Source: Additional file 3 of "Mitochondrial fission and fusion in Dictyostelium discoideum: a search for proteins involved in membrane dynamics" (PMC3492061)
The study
The authors set up a live-cell confocal assay to ask whether single mitochondria in Dictyostelium divide or join, and how often. They compare wild-type cells with strains each lacking one protein that has some known link to mitochondria.

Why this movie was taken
It is the example for the cluA- strain, which lacks the protein CluA. Two living cells are in view, one upper and one lower, in a single panel. Mitochondria are stained with MitoTracker Red CMXRos (red); nothing else is labelled. Each frame is a single confocal plane about 1.1 µm deep (63X objective, no averaging), so mitochondria can move into or out of view. Frames were taken every 0.677 s; the printed clock runs from 00:00 to 00:54 (min:s). Filming in this assay lasted 100 s or until the dye bleached. Scale bar 5 µm. The white box and white oval were added by the authors to mark regions of interest.

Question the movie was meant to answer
Without CluA, how are mitochondria arranged in the cell, and do individual mitochondria change in number, shape, position or contact with one another over time?

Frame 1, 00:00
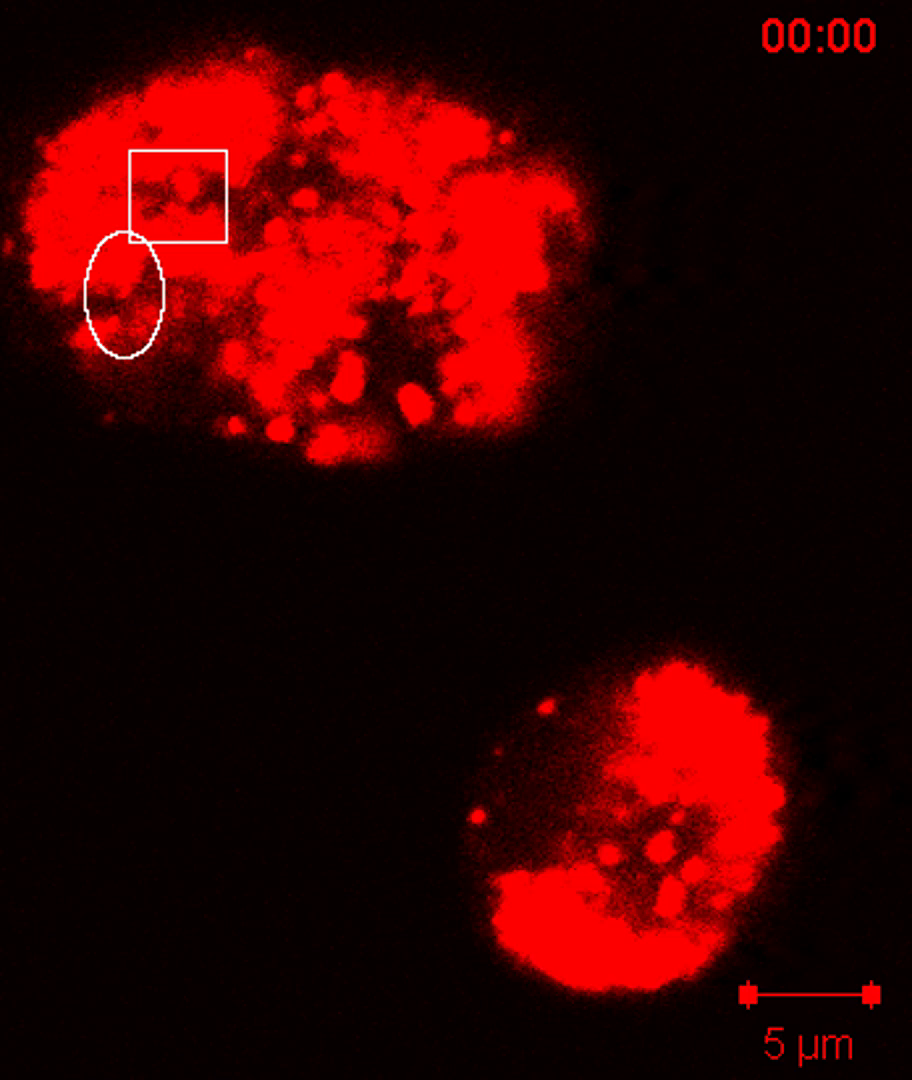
These two Dictyostelium amoebae lack CluA, and their mitochondria are crowded: loosely in the upper cell, tightly on one side of the lower. In wild-type cells, mitochondria are mostly separate spheres and rods, dispersed through the cytoplasm, moved mainly along microtubules, and remodelled by fission and fusion. CluA belongs to the conserved Clu/CLUH family; CLUH in animals binds mRNAs for nuclear-encoded mitochondrial proteins. Earlier work showed that losing CluA makes mitochondria cluster, loosely or tightly, but how it prevents clustering is unsettled. Faulty transport is less likely, since mitochondrial speed is about the same with and without CluA (PMC4801864). Blocked separation after division and excess adhesion remain possible.

MitoTracker accumulates according to membrane potential, so the strong staining suggests the mitochondria were energised when loaded. In the lower cell they form a thick crescent, with several free round ones in its hollow and a few small ones at the nearly empty opposite edge. The upper cell holds broad masses separated by mitochondria-poor spaces, which may contain the nucleus or vacuoles. A wild-type cell filmed in the same assay also has dense, touching groups, so the lower crescent shows the mutant arrangement more clearly. A few mitochondria, roughly 0.5–2 µm long, lie free. Within the masses the signal is saturated, so touching neighbours cannot be told from fused ones. Cluster margins and free individuals can best show whether mitochondria leave, join, divide or fuse.

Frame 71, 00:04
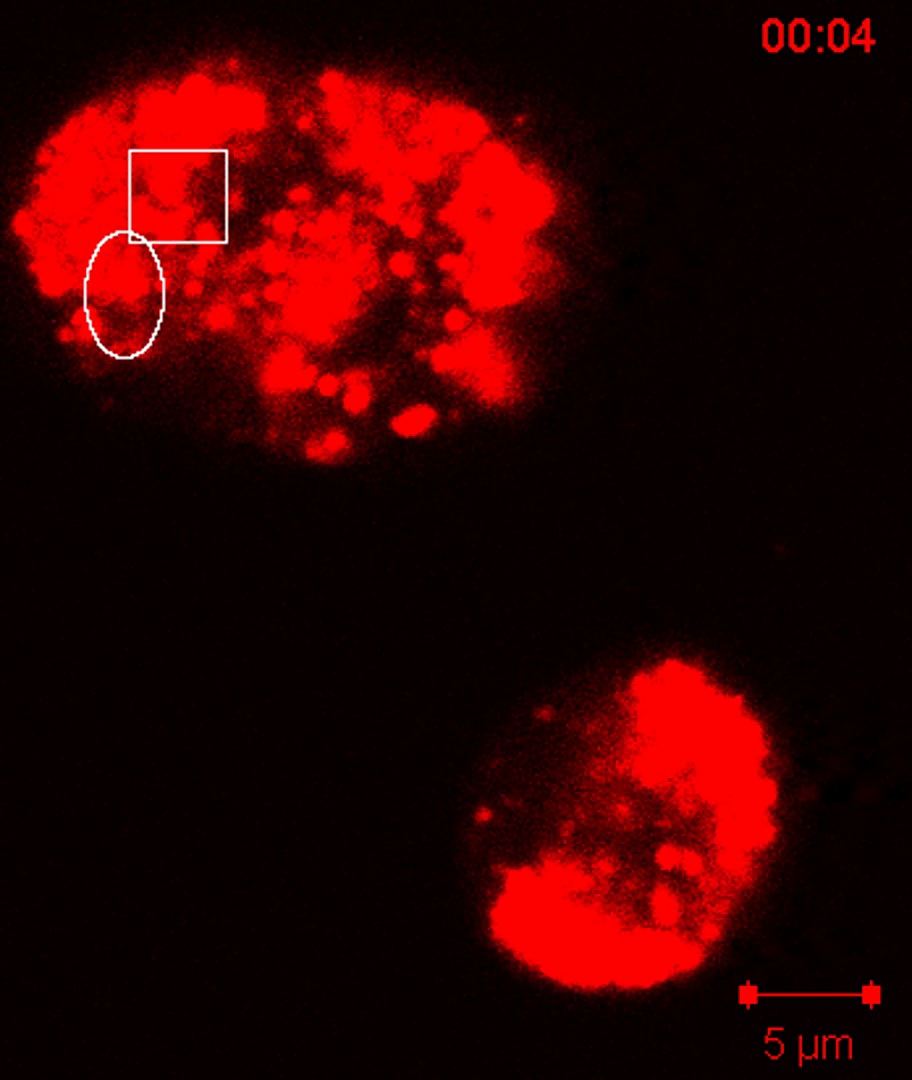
The upper cell's mitochondrial clusters are loosening at their margins within four seconds, so loss of CluA does not lock every mitochondrion into a rigid mass. The right-hand mass splits into a larger upper and a smaller lower block, and small round mitochondria become distinct in the widening space between it and the central mass. Cytoplasmic flow or cytoskeletal pulling probably shifts them, though movement through the thin optical plane and slight bleaching could also open gaps.

Near the lower edge, one free oval mitochondrion keeps roughly its size while drifting about half a micrometre and turning from upright to nearly sideways; its changed outline is therefore mostly rotation. A small mitochondrion appears beside its neighbour, but no neck precedes it, so fission is not shown. Inside the box, mitochondria close up part of the earlier gap, which shows contact but not fusion.

The lower cell's crescent holds its shape, so clustering is more stable there.

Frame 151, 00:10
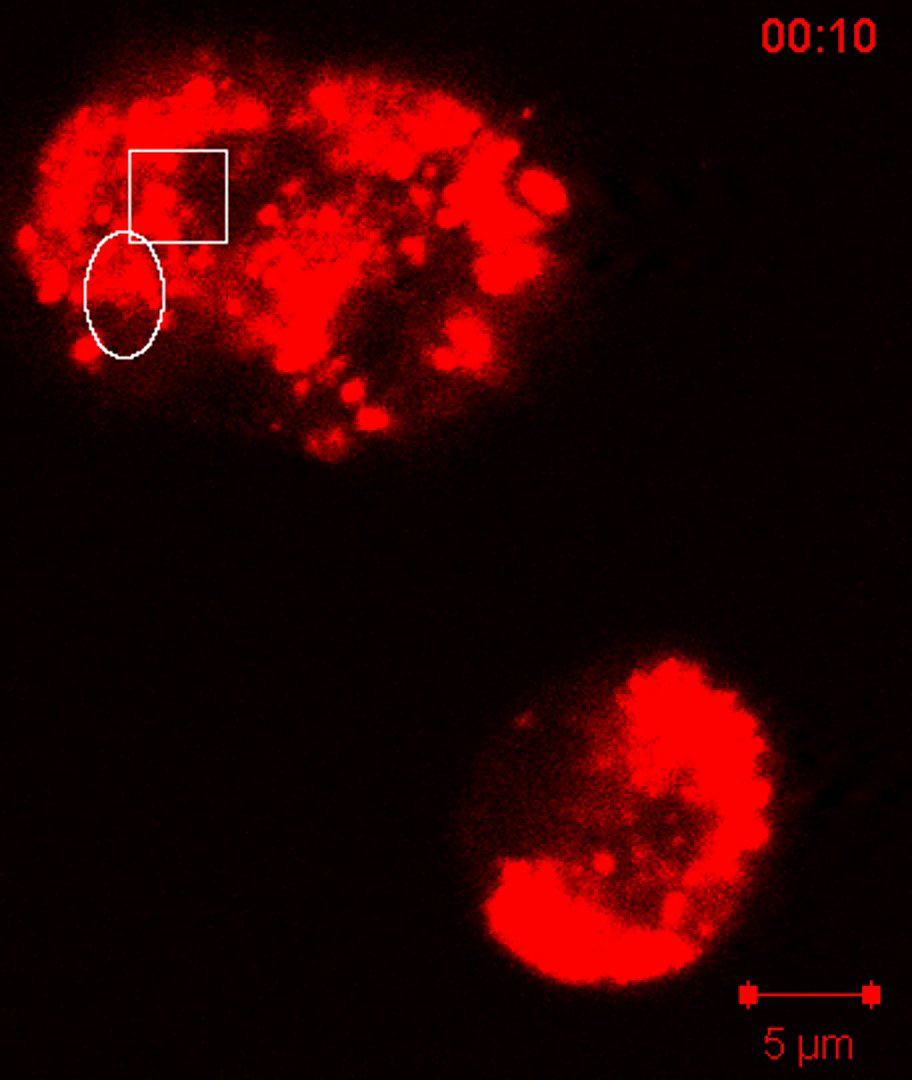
The upper cell keeps reorganising its mitochondria, as both clusters and single mitochondria change neighbours within seconds. A smaller cluster below the central mass becomes continuous with it, while along the cell's outer flank an oval mitochondrion about 2 µm long becomes distinct from the right-hand mass. At least some contacts within the clusters are therefore probably reversible, although movement through the optical plane could also expose that edge.

The free oval mitochondrion noted earlier moves about 1.7 µm along the lower margin, nearly all of it after 00:07, and ends up against its round neighbour, which drifts the same way. Its peak pace, about 0.6 µm/s, is several times the 0.16 µm/s average measured for mitochondria in such cells (PMC4801864), so shared cytoplasmic flow is likelier than ordinary motor transport alone. The two outlines remain distinguishable, so this shows contact rather than fusion. Just before, that neighbour changed too: a hazy cap sharpened on its side by 00:05, giving a bent, two-lobed body, and by 00:06 the lobes were separate round mitochondria that stayed apart. The original body ended at a little over half its earlier area, as fission would leave it, but a cap rising from below and then coming loose fits equally well.

The lower cell's crescent persists while small mitochondria in the adjoining cytoplasm shift or leave the plane.

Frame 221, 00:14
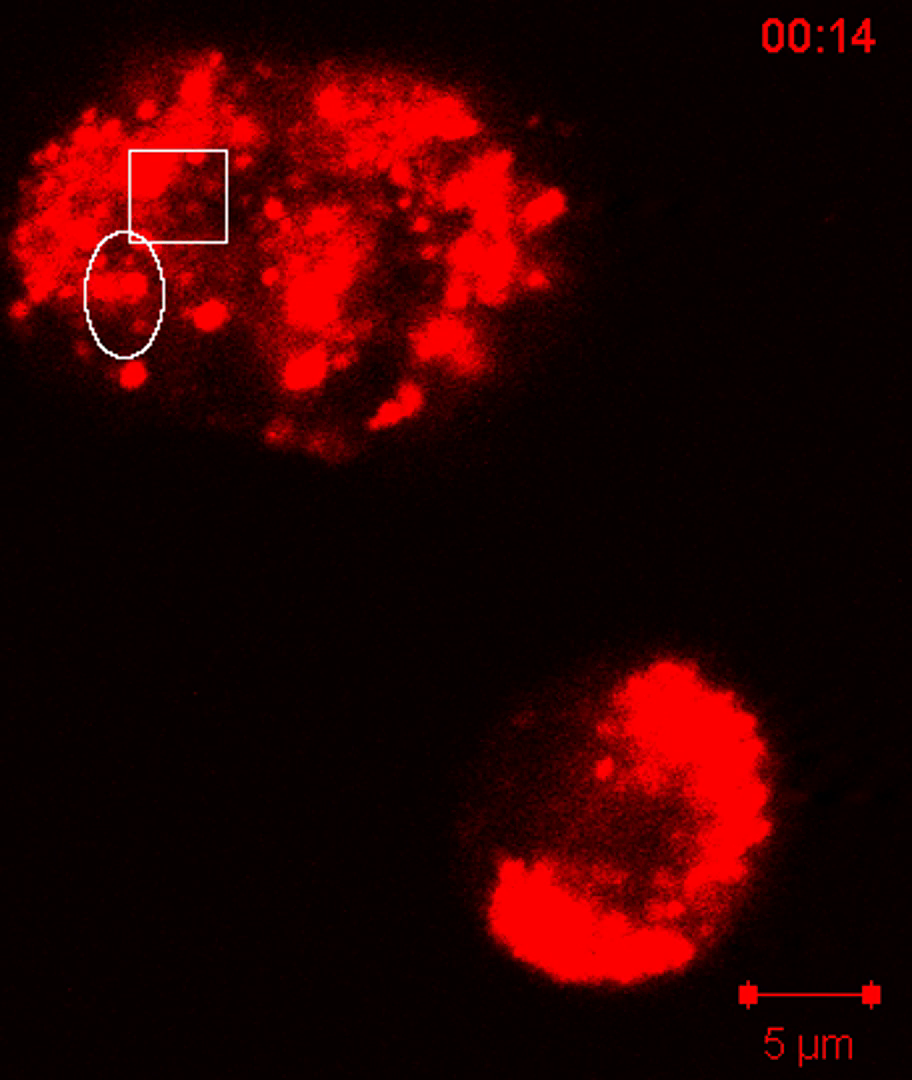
The upper cell's mitochondria keep making and breaking contacts, and one pair is now a candidate for fusion. The two round mitochondria near the lower edge move together by more than 1 µm, touch across a narrow bridge, then travel and turn as one elongated body with a slight waist. Staying joined through that movement suggests tethering or outer-membrane fusion, but simple adhesion fits equally well because no matrix mixing can be seen.

The central mass does the reverse: its lower end narrows and rounds into a separate block about 2 µm across. Contacts here therefore seem reversible, although shifts through the plane could contribute. Small mitochondria come and go inside the box, and a larger one brightens between the oval and the central mass without budding from a neighbour, so they probably crossed the focal plane rather than divided.

In the lower cell, one small mitochondrion fades as another stays visible beside the crescent, which remains intact while individuals around it turn over.

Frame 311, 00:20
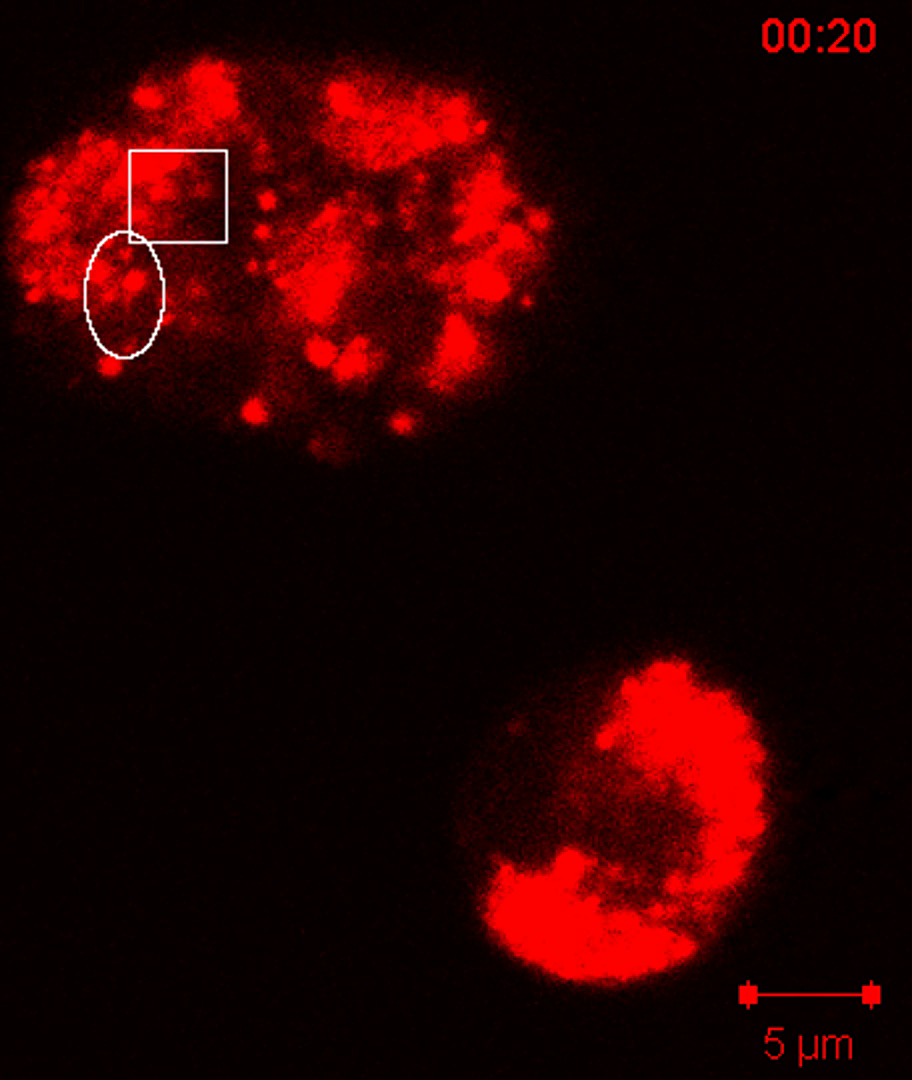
The upper cell undoes last interval's fusion candidate, which weakens that reading. The joined pair near the lower edge bends, its waist deepens, and by about 00:18 it is two bodies; the smaller then fades, leaving one round mitochondrion. Adhesion and release explains this most simply, although fission is not excluded and the fading partner probably left the plane.

Other groups also loosen. The rounded block below the central mass becomes a small round body beside a lobed one, and in the white oval, mitochondria draw into one compact clump by 00:18, then open into several small bodies two seconds later. Such quick reversals favour shifting, weakly held neighbours over matrix fusion and division. The free mitochondrion beside the oval shrinks away without visibly joining anything, while another sharpens at the lower edge, both suggesting focal crossing.

In the lower cell, a small mitochondrion moves about 1 µm to abut the crescent's upper arm, and a knob appears on its lower arm. The crescent may therefore gain members by contact while its overall shape holds.

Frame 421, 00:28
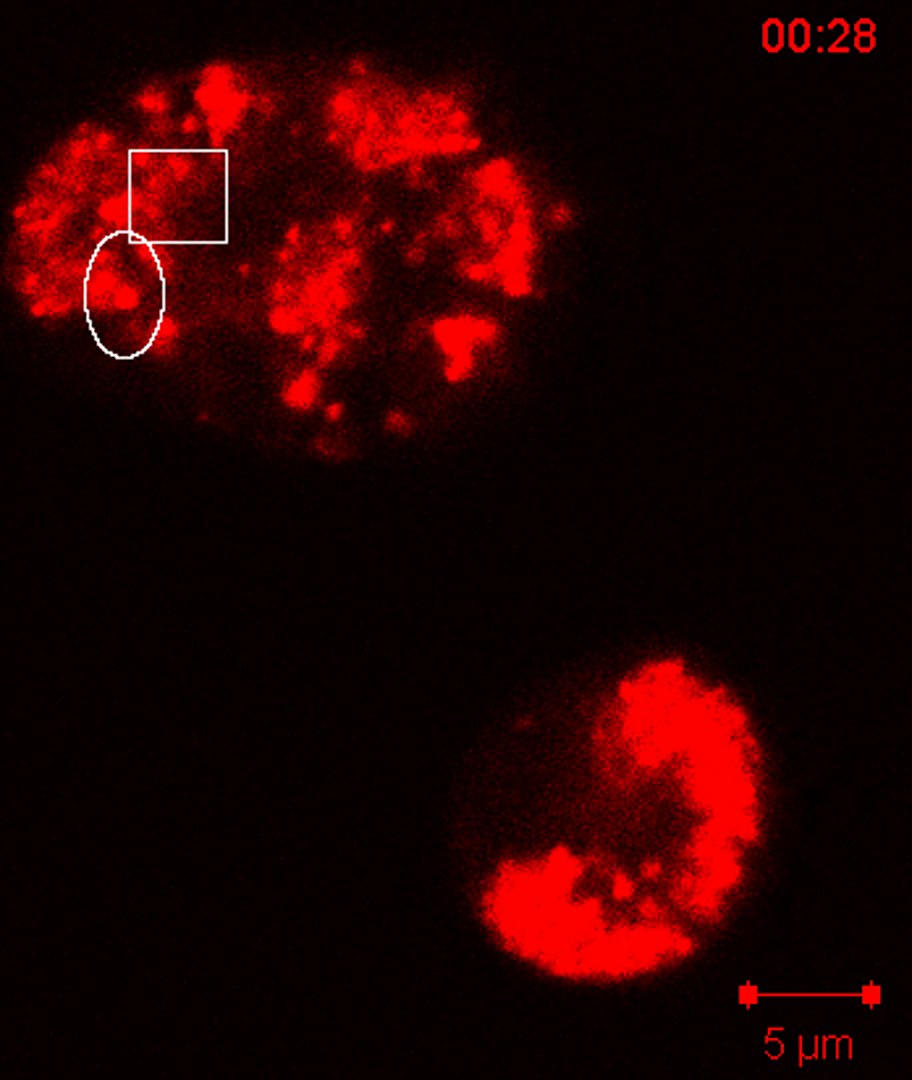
The CluA-lacking cells keep exchanging mitochondria between groups, but nothing here needs fission or fusion. In the upper cell, the free round mitochondrion near the lower edge travels about 2 µm inward in under three seconds, then disappears by 00:24 without visibly joining a neighbour, so it probably left the plane. The pair below the central mass merges into one outline by 00:22, then thins. A new body sharpens nearby from a faint haze, is round by 00:26, and reaches the mass's trailing end by 00:28, which looks like focal crossing followed by contact. The right-hand lower block tilts and reshapes within seconds, while mitochondria in the oval regroup again, supporting weak, reversible contacts.

In the lower cell, several small mitochondria become distinct in the crescent's hollow. They may have peeled from its inner margin or risen into view. The one that abutted its upper arm is no longer distinct, so lasting recruitment remains unproven.

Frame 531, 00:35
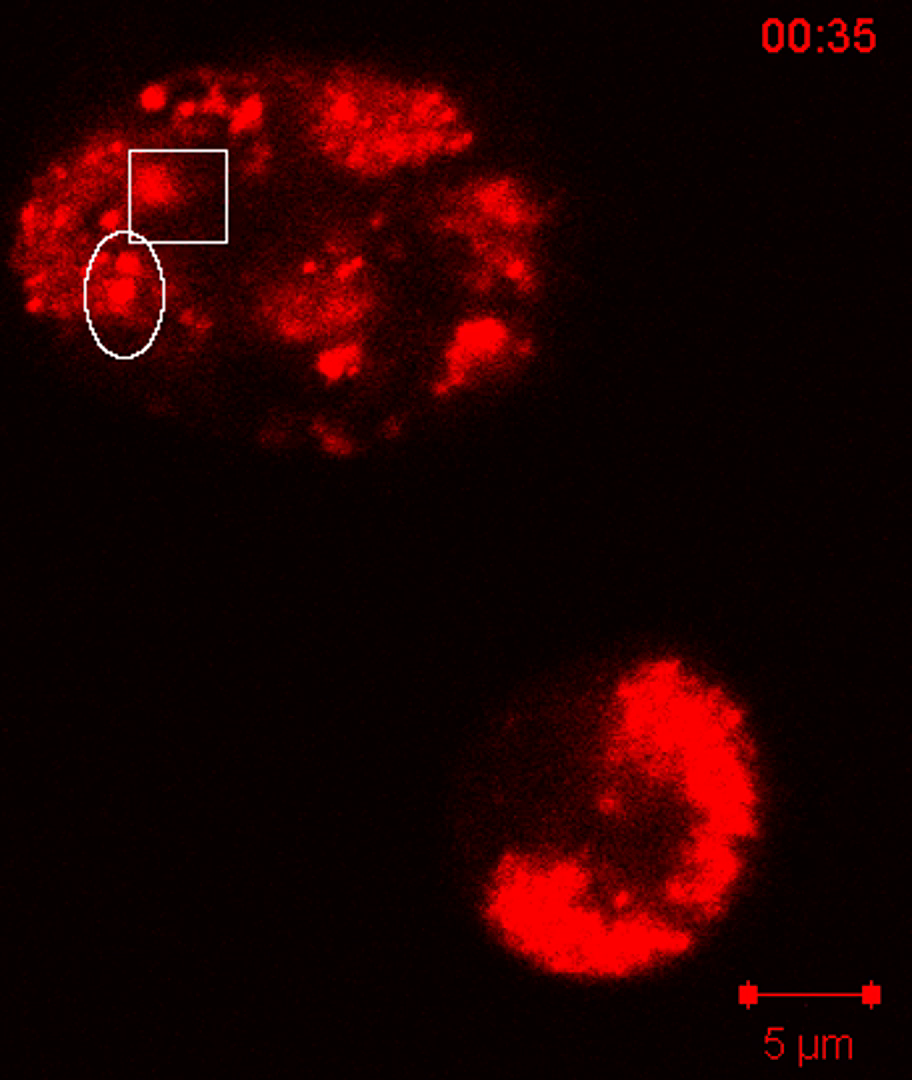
The upper cell is loosening its clusters further, in line with weak, reversible contacts between mitochondria. The clump along its upper margin opens within about three seconds into a row of round mitochondria. They appear at several places with no narrowing necks, so unpacking of existing neighbours explains this better than division. The body below the central mass moves nearly 2 µm, presses against the mass by 00:30, then separates again by 00:35 as a smaller lobed group. The lower right-hand block draws out a tail of small mitochondria, then shortens, as if flow or cytoskeletal pulling shears loosely attached members. In the oval, mitochondria regroup again.

In the box, a broad mass brightens out of haze from 00:29, touches the neighbouring group by 00:31, then shrinks to an isolated body about 2 µm across by 00:35. At that size it is more likely a clump of several mitochondria than one.

The central and right-hand masses turn dim and hazy while nearby mitochondria stay crisp, so they are probably sinking out of the plane, with bleaching adding to the loss. Because this dye is largely retained once bound, the dimming says little about membrane potential.

In the lower cell, the mitochondria in the crescent's hollow dwindle to about one, and another appears off its upper arm. The crescent persists, though its saturated signal would hide internal rearrangement.

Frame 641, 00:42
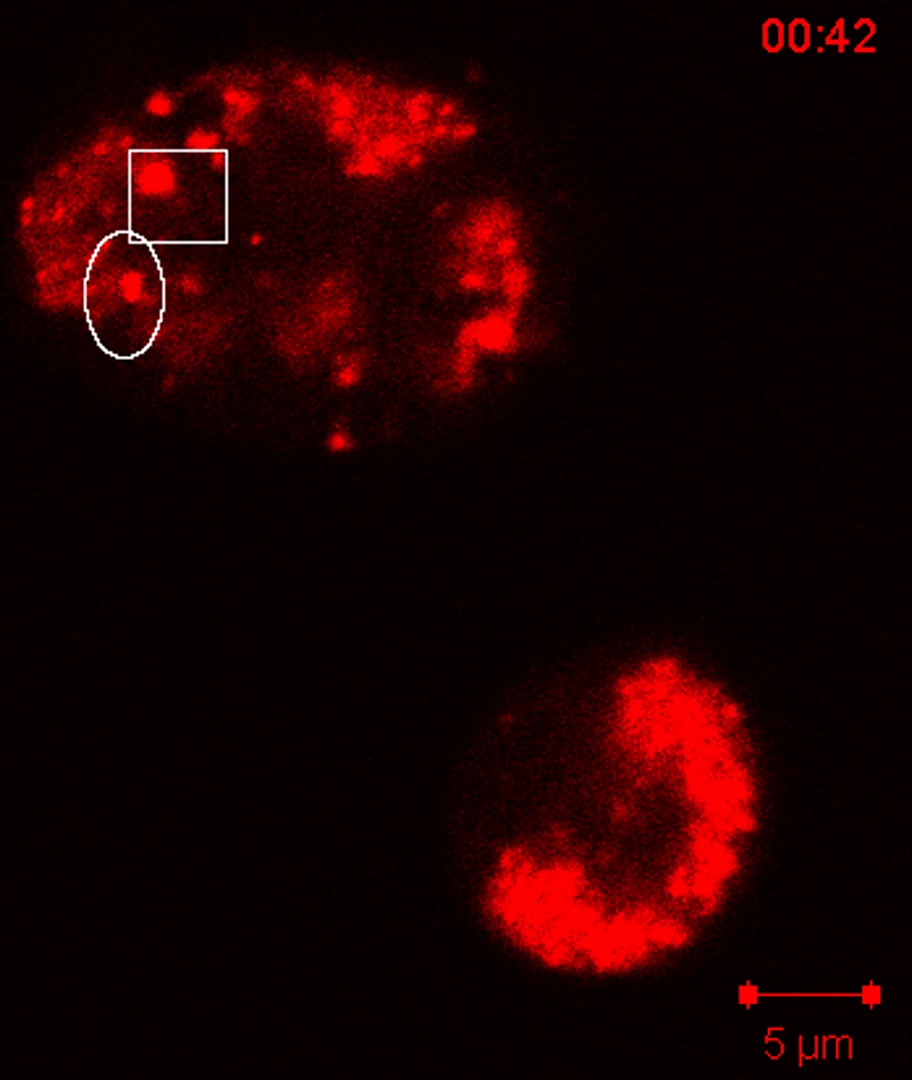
The upper cell's mitochondrial clusters keep shifting as loosely held groups, now closing as well as opening gaps. The right-hand mass and the block below it come together by 00:42 into a nearly continuous, lumpy band along the flank, which shows contact but not fusion.

In the oval, an elongated clump resolves into separate bodies by 00:39. Two of them stay apart for about two seconds, approach by 00:41, and share one outline about 1.4 µm long by 00:42. This looks like fusion, but the joined body covers less area than the two did apart, so one may have slid partly over the other, and adhesion fits as well.

The central mass briefly regains crisp mitochondria at 00:41, then blurs again, which favours movement through the plane. The body in the box also sharpens, blurs and sharpens without a partner.

A small mitochondrion between the box and the central mass appears alone by 00:37 and stays within a region about 0.6 µm across while others regroup, so flow is not uniform; it may be tethered locally.

The lower cell's crescent persists but looks less saturated and more granular, probably from bleaching, while the mitochondria in its hollow fade.

